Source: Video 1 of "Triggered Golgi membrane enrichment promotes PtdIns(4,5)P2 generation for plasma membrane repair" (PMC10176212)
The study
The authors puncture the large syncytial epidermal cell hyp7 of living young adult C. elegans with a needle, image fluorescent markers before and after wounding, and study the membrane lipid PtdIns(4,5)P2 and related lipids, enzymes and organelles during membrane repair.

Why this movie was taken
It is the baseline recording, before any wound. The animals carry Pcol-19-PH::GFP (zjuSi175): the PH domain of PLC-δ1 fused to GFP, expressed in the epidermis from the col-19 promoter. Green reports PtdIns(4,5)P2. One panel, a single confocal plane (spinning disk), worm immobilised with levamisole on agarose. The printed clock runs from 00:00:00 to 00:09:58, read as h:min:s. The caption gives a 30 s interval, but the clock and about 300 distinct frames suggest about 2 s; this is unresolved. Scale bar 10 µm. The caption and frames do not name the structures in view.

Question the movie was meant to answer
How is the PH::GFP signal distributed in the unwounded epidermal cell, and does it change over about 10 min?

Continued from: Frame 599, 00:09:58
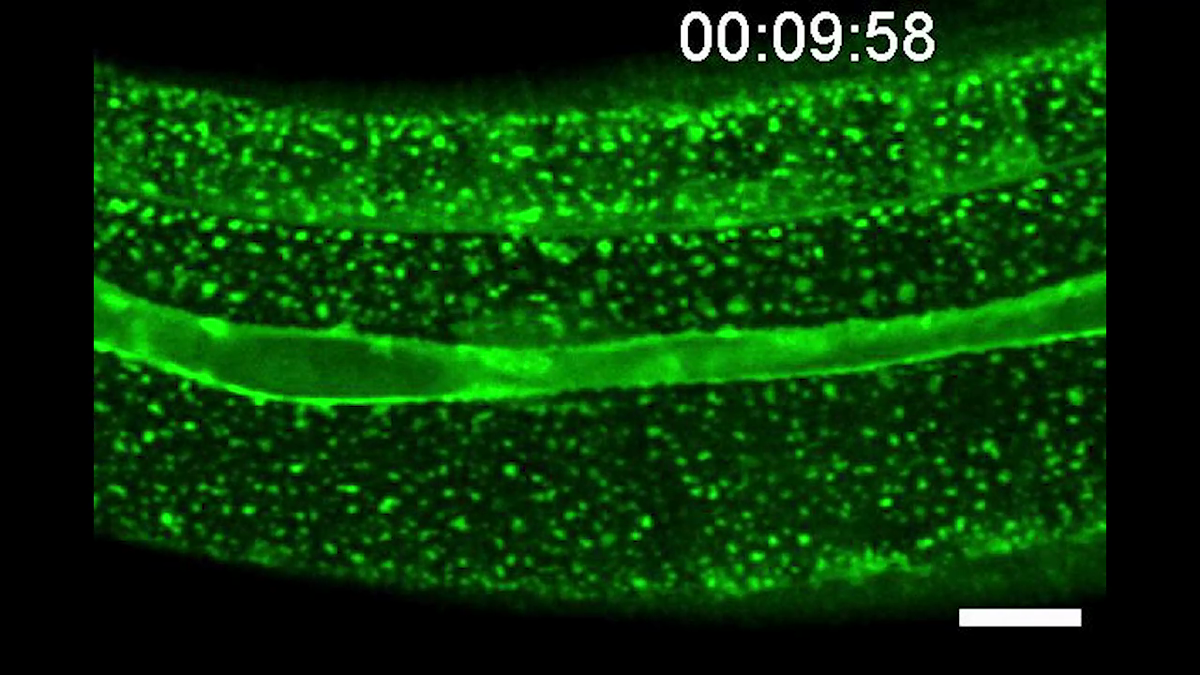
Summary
The adult epidermis, largely the syncytium hyp7, maintains PtdIns(4,5)P2 on the inner face of its plasma membrane through opposing kinases and phosphatases. In other cells, this lipid anchors actin regulators and supports membrane traffic. PH::GFP binds its headgroup, but folded membrane and unbound probe also add signal.

At 00:00 the unwounded epidermis shows many puncta, mostly about 0.8 µm across, over a dimmer background in territory that is probably hyp7. These flank a band, probably the seam syncytium, with bright borders and a mostly diffuse interior. The pattern barely changes: about 97% of puncta in the flanks beside the seam at 09:52 match one present at the start, with about 0.3 µm of shared drift. Such durability exceeds that of typical clathrin pits, which last about a minute in other cells (PMC2731173). Other work found hyp7's PH-labelled domains relatively static at rest (PMC7043892) and matched them to meisosomes, folded apical membrane about 0.7–0.8 µm long (PMC10010689), so anchored folds are a strong candidate. Meisosomes are nearly absent over muscle, though, and puncta here are equally dense beyond the possible muscle margin, so stable lipid domains, docked compartments or a misread margin remain possible. Lipid synthesis and breakdown are probably balanced, but turnover was not measured.

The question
PH::GFP lies in discrete puncta across probable hyp7, along the borders of the probable seam and in a diffuse pool that is strongest just beyond the possible muscle margin. This distribution changes little over about ten minutes by the clock. Two slow intensity changes occur: the flanks beside the seam dim by about 7–10%, in puncta and background alike, and the worm's curved flank brightens by about 10%, mostly between about 01:10 and 02:20. Mild bleaching with a slight roll or focal shift fits both better than a change in lipid; probe does not visibly move from puncta into the diffuse pool, and no focal accumulation forms. In a wounded animal from the same study, by contrast, PH::GFP builds around the hole for about 45 minutes.

The movie answers the descriptive question clearly for this animal and plane. It answers the lipid question only partly: puncta could be enriched lipid or extra membrane, cell identities are inferred, and the frame interval is unresolved. The baseline is also shorter than the wound response it serves. One animal cannot show variability, and small, brief events could be missed.

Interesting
1. Puncta are about five times denser in probable hyp7 than in the probable seam. The two syncytia may organise their apical membranes differently, in line with meisosomes being absent from seam cells (PMC10010689), or the plane may cut the seam deeper. The contrast is clear, its cause moderately uncertain. Z-stacks with seam, meisosome and general membrane markers, plus a non-binding PH control, would test this.

2. Bright puncta line up about 1 µm to the seam side of the possible muscle margin, at twice the usual density, persisting from 00:00 to 09:58. The boundary between muscle-attached and free epidermis might organise membrane folds or docked compartments. The row is clear; its link to muscle is a guess. Co-imaging muscle and hemidesmosome markers, then electron microscopy, would help.

3. The probable seam contains a dim interior region about 20 µm long beside a brighter patch, both lasting throughout. The region is probably too long to be one nucleus; deeper cytoplasm, or a large organelle excluding probe, could explain it, and the patch could be membrane grazing the plane. A similar dim, lens-shaped stretch in the study's unwounded mKate2::P4M animal contains puncta, which favours cytoplasm. Its persistence is clear, its identity very uncertain. Z-stacks with nuclear, organelle and membrane markers would distinguish these.

